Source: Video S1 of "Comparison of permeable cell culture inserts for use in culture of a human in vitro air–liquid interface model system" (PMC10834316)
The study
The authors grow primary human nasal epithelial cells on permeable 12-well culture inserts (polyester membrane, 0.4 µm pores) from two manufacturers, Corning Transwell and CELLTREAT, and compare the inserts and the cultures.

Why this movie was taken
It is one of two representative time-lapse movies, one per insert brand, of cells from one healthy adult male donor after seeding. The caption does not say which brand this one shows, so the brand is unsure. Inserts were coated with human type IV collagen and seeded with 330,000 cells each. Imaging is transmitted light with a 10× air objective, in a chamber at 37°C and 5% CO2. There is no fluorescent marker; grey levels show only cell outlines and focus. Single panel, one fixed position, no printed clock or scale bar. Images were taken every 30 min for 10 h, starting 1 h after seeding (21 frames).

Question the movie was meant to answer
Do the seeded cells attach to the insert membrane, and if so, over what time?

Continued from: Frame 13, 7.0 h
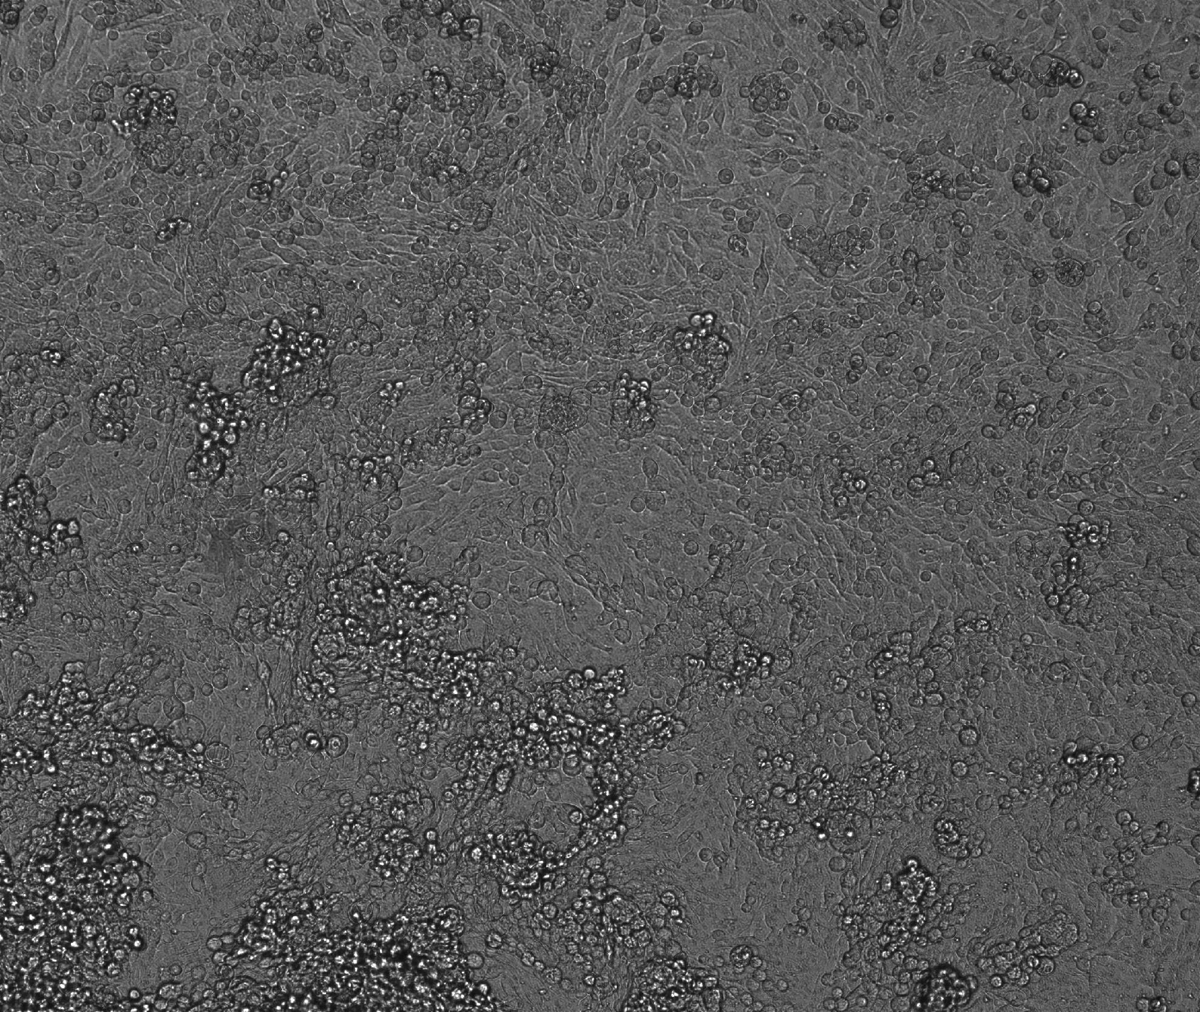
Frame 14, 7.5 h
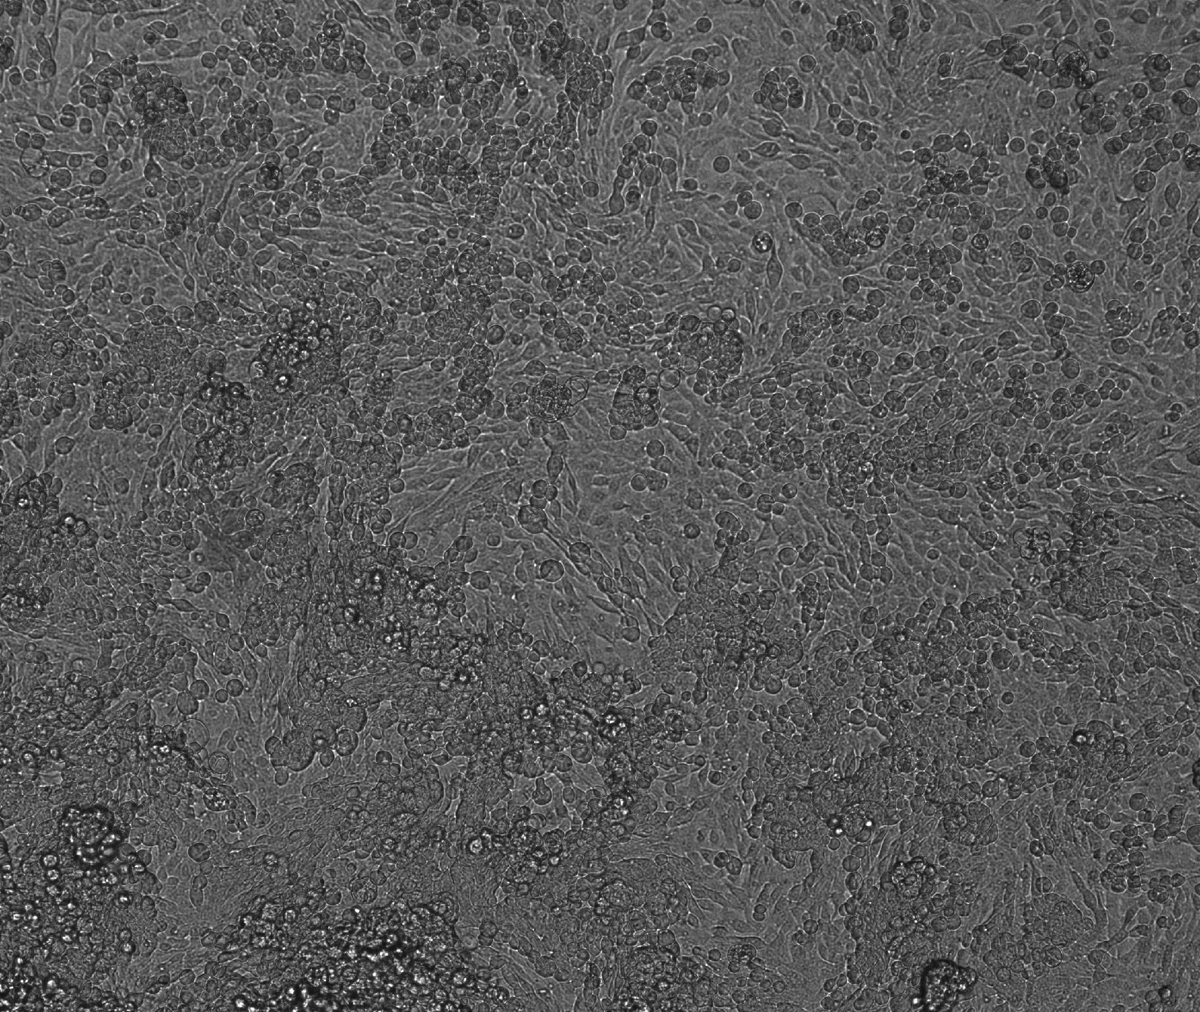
The two-tier arrangement persists: a spread, nearly continuous layer on the collagen, with many round cells resting on it singly, in short chains and in small clusters. Their sudden return in the sparser region, alongside sharper spindle outlines, comes mainly with another change of focus. Hundreds of cells detaching or rounding for mitosis within half an hour is unlikely, especially as the streams of flat cells between them remain intact.

The flat cells and many clumps again shift together, by up to about one round-cell diameter, over a membrane whose fine marks stay still. Clumps that travel with the layer in this way are probably held to it by cells at their base rather than floating free. Most heaps look less refractile, but against the differently focused 7.0 h view that cannot be read as spreading. The densest region and one tight clump near it still stand out, probably because they are thickest. The smooth round cells may be alive but blocked from collagen by the sheet beneath; some granular ones may be dying.

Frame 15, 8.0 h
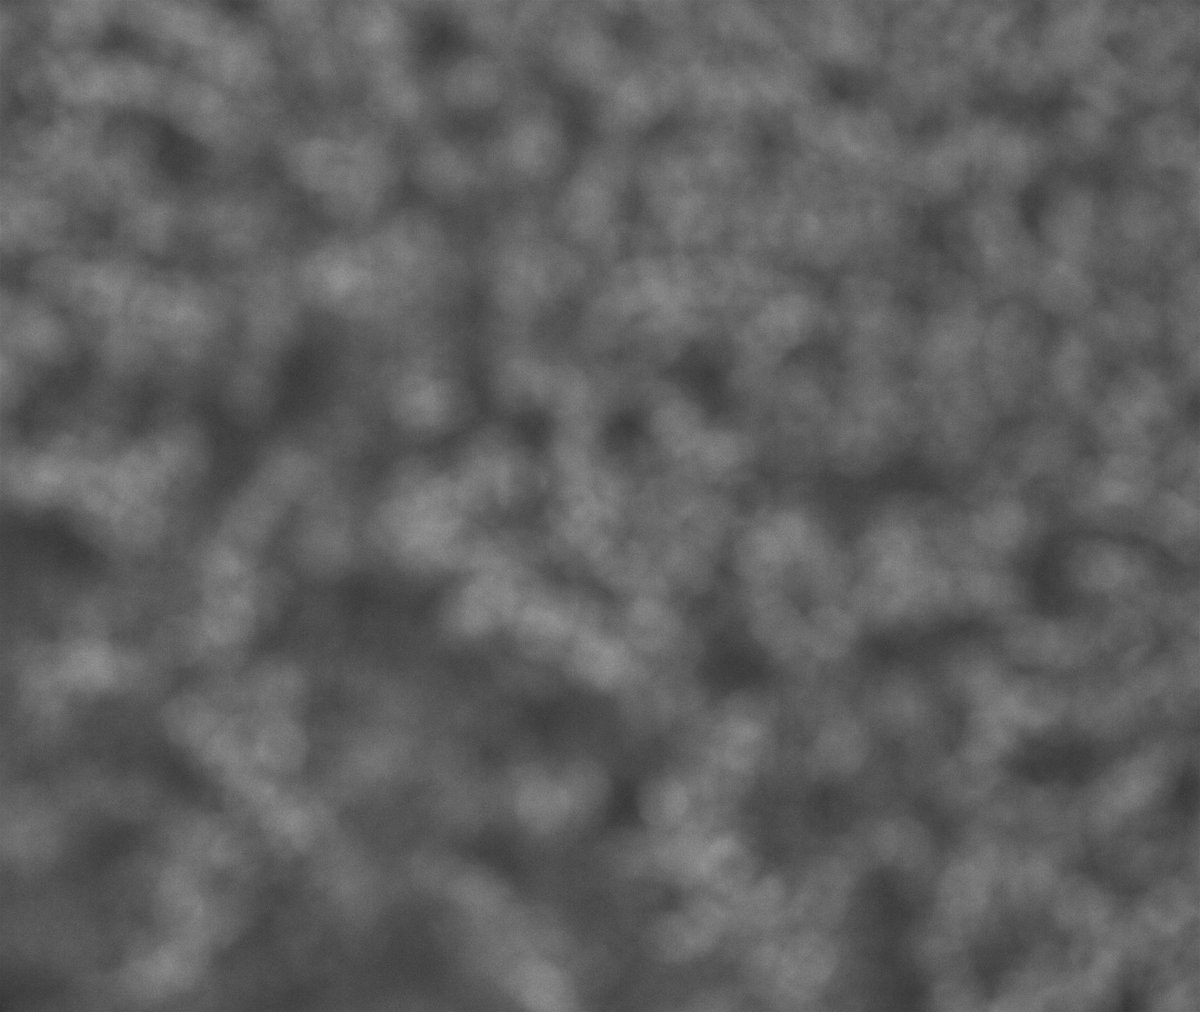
The two-tier layer appears to have kept its coarse arrangement through this half hour, but new attachment or spreading cannot be judged. Severe defocus hides every cell outline, so the loss of detail does not mean that the sheet has rounded up or lifted off.

Broad dark patches lie close to many clumps seen at 7.0 and 7.5 h, probably because piled cells scatter or deflect more light. Brighter tracts match several areas of flat cells. This argues against mass detachment and fits clumps held by cells beneath them. The match is too coarse to show a shift of a cell diameter or so, so it neither confirms nor excludes that the sheet went on moving as it did in the previous half hour.

Some clumps that looked only weakly refractile at 7.5 h also coincide with dark patches, so they probably remain thicker than the surrounding sheet and had not simply spread out. Defocus cannot give their height, however, and crawling, cell death or shifts of single round cells would go unseen.

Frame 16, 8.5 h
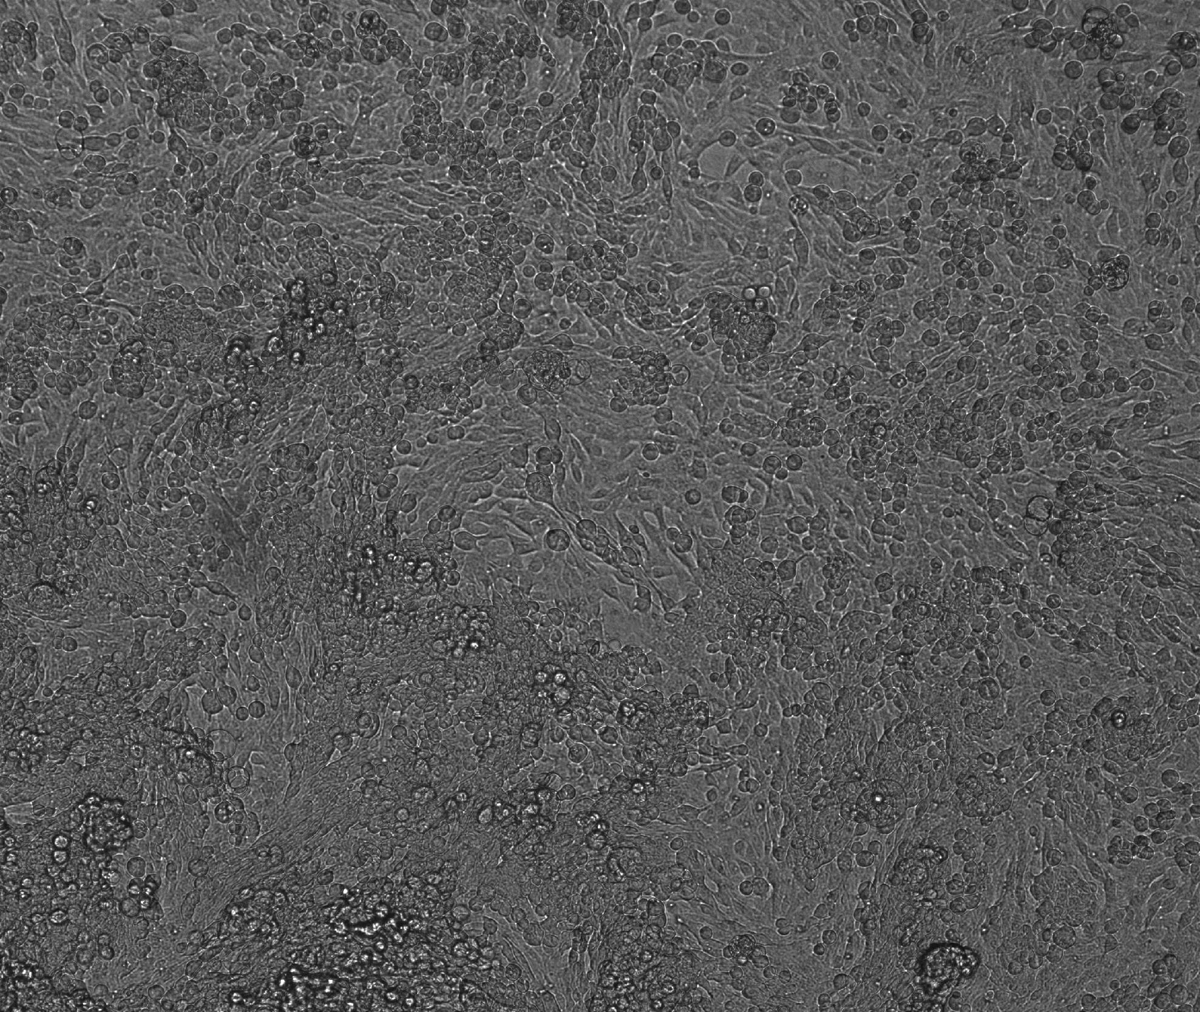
The attached sheet has come through intact and is flowing over the membrane as a unit, still carrying an upper tier of cells that have not spread. With focus restored, flat cells lie edge to edge and spindle-shaped cells run in streams that are more strongly aligned than at 7.0–7.5 h. Since 7.5 h, flat cells, round cells and clumps have shifted together by nearly two round-cell diameters, broadly away from the densest region, while fine marks on the membrane stayed in place. The blur at 8.0 h therefore hid coordinated movement, not mass detachment. Crawling cells coupled through cadherin junctions would explain it; in differentiated bronchial epithelium, cells likewise elongate and align into cooperative migratory packs when they unjam (PMC7542457).

Many smooth round cells remain, singly, in chains and in clusters. Some teardrop-shaped or bulging spindle cells sit among the streams; they may be wedging into the sheet through actin-driven protrusion, or partly losing their hold, and single frames cannot tell which. Crowding may now limit access to collagen, although heaps are still thinning and some round cells may be non-viable. Smooth, cell-sparse patches may hold very thin cells or bare membrane, so complete confluence is not shown.

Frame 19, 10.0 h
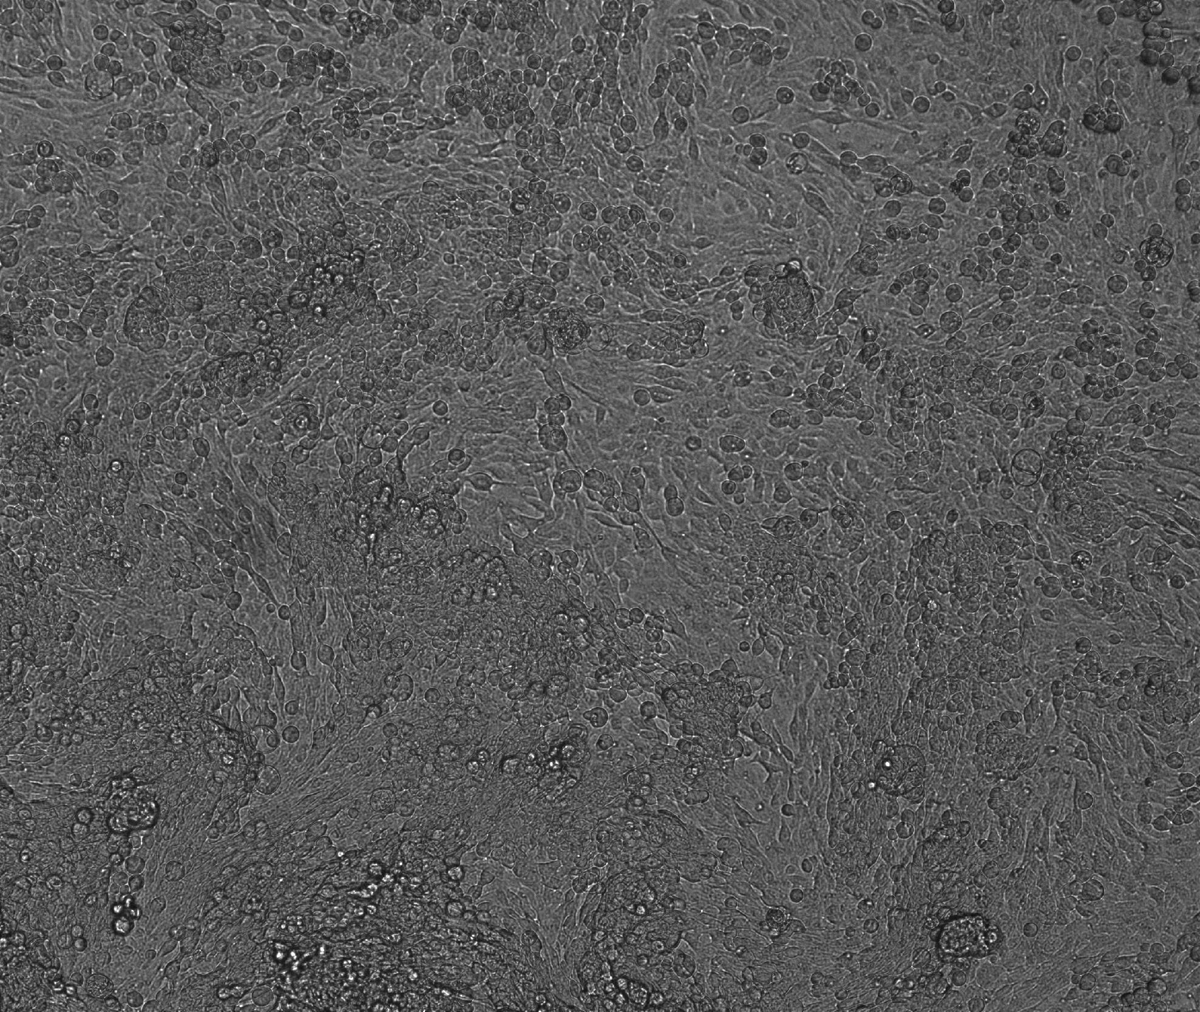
The sheet is now migrating collectively, while heaps on it continue to thin. Across nearly all of the field, flat cells, streams and clumps advance in a similar direction by about one round-cell diameter every half hour, steadily over these frames. They move broadly from the densest region toward the initially sparser one, and more slowly at the margin of the densest region. Marks on the membrane do not move, so this is not the insert shifting. Crawling along an uneven cell density, coordinated through cadherin junctions and actomyosin, probably drives it; tension from cells beyond the field could contribute.

Over these similarly focused frames the densest region loses nearly half its remaining refractile area and shows more aligned, flat cells. The already compact knot beside it gains a sharper edge as stragglers separate, and another clump pulls in its ragged corner to become a smooth-edged oval. Cadherin adhesion and cortical tension would do this, while other heap cells probably squeeze down to the collagen. Smooth patches among the streams are smaller or less sharply bounded.

So attachment is visible by 1 h, and a connected layer covers most of the membrane by about 5.5–7 h. At 10 h many round cells remain unspread, especially in the sparser region; their viability is unknown, and tight junctions cannot be judged here.

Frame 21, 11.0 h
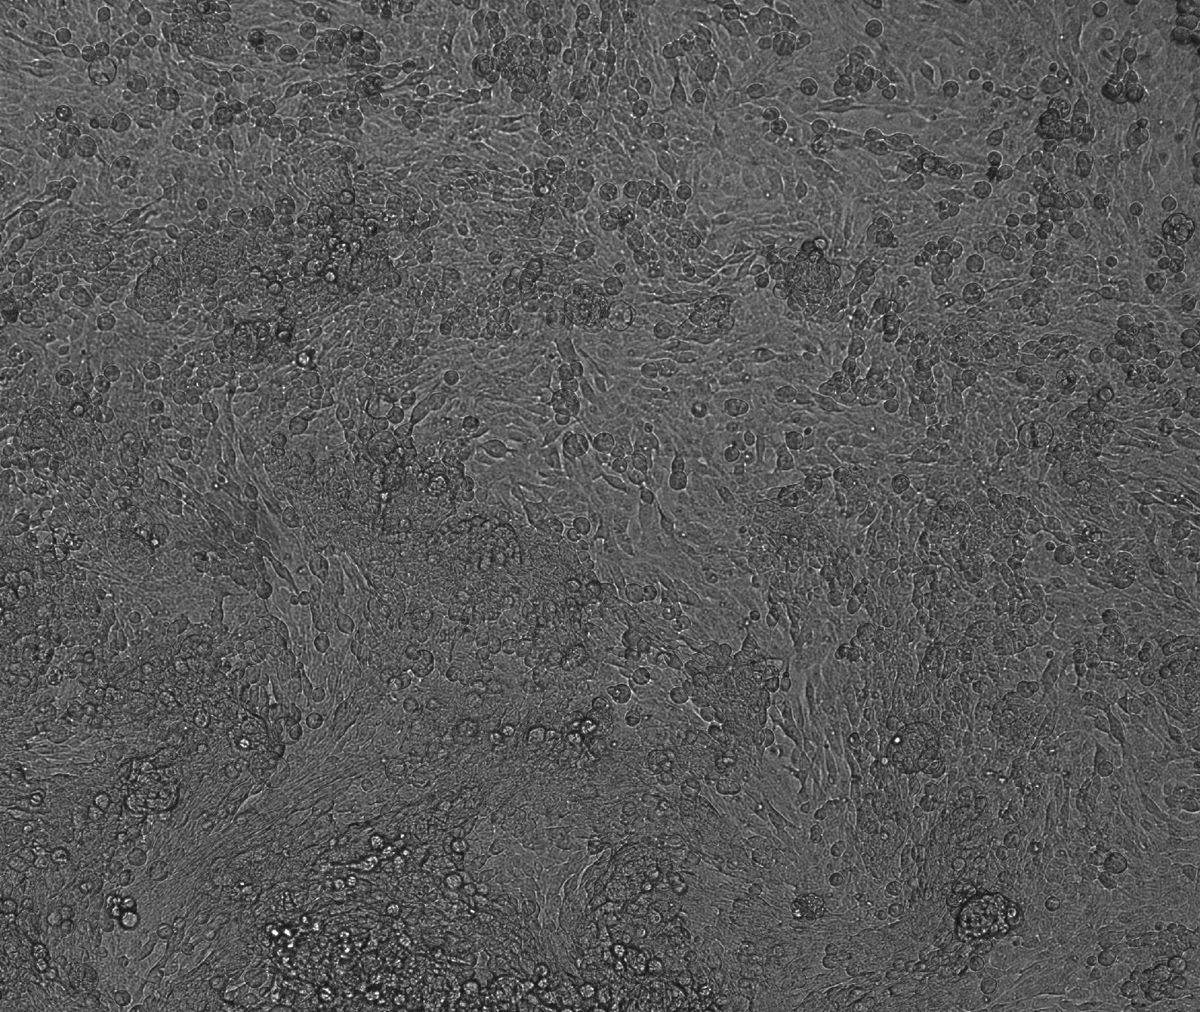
The attached sheet keeps migrating through the last hour without coming apart, and its passengers travel with it. Widely separated clumps and the flat cells between them again shift together by about one round-cell diameter each half hour, while the fine marks on the membrane stay still. This is movement of the cells over their support, not drift of the insert. Local directions differ somewhat and cells at the densest margin move less far, as expected of a deformable, junction-coupled sheet rather than a rigid object.

In the sparser region, one cluster becomes a little more compact, again consistent with cadherin adhesion and actomyosin tension. The smooth-edged oval beyond the densest region barely changes shape. The knot beside the densest region loses its hard outline, so its cells may be sinking into the layer, although a small focus change could do this too. Heap thinning has nearly stopped in the densest region; piled cells appearing at its edge were probably carried in from beyond the field.

Attachment thus remains extensive but incomplete at 11 h: many round cells, alive or dead, still rest on the sheet.

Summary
Nasal epithelial cells build their first layer by anchoring to type IV collagen, then flattening by actin-driven protrusion while cadherin contacts probably hold neighbours together. In primary bronchial cells, blocking integrin α2 reduces adhesion to collagen IV (PMC7301290). At 1 h attachment has begun unevenly: some cells in the sparser region are already flat spindles or polygons, while cells in the densest region lie piled and refractile. By 2.5–4 h more cells spread and the piles break into clumps, between which broad, thin cells cover the membrane. By about 5.5–7 h the attached cells form a connected, nearly continuous sheet. Its cells align into streams from about 5 h, increasingly until about 9 h. The sheet also starts to move: sheet and passengers shift together from about 5.5–7 h, speeding up to about one round-cell diameter per half hour by 9–11 h, broadly away from the densest region. Marks on the membrane stay still, so this is collective migration rather than insert drift. Heaped, refractile cells fall from about a quarter of the field at 1 h to under 1% by 10 h, then change little; an exact rate is uncertain because refractility depends on focus. Cell outlines are lost to defocus at 3.5 and 8.0 h, but the focused frames that follow show no mass detachment.

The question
Yes, many seeded cells attach, and the movie answers the timing partly. Flat, angular cells at 1.0 h show that attachment began before filming, so its onset is missed. Frames from 2.5 to 5.5 h show progressive spreading, and those at 5.5–7.0 h a connected layer over most of the membrane. The sheet stays spread to 11 h, but its cells are not fixed in place: they crawl while remaining attached. Attachment remains incomplete at 11 h, when many round cells and several clumps still lie on the sheet. Without a wash or viability dye, loosely held, dead and blocked cells cannot be separated, nor can complete confluence be shown. One field of unknown brand cannot compare the inserts.

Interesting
1. The sheet flows as a unit within hours of attaching, with spindle-shaped cells aligned in streams. I am confident of the motion and alignment, not of the cause. The companion movie also shows coordinated flow late, in a broadly similar direction, so a shared cause such as uneven seeding or culture handling is possible. Differentiated bronchial epithelium can form elongated, cooperative migratory packs (PMC7542457), but some cells here could be fibroblasts. Staining for keratin 5, p63, vimentin and PDGFRα, tracking of labelled nuclei, even versus graded seeding, and Rac or E-cadherin inhibition would test this.

2. Some clumps stay or become compact, smooth-edged bodies on the sheet and ride along with it, so they are probably held by it. Whether their cells are alive is unknown: they could be cohesive, spheroid-like groups or dying aggregates. Live/dead and caspase-3 dyes, E-cadherin blocking and myosin inhibition would distinguish these.

3. Round cells remain abundant at 11 h in the initially sparser region, while much of the densest region has become sheet. Lack of space alone would not predict this. Flow toward the sparser region could carry them there; less adhesive or non-viable cells, or mitotic rounding, could contribute. Z-stacks, tracking of labelled cells, phospho-histone H3 staining, and viability staining before and after washing would help.

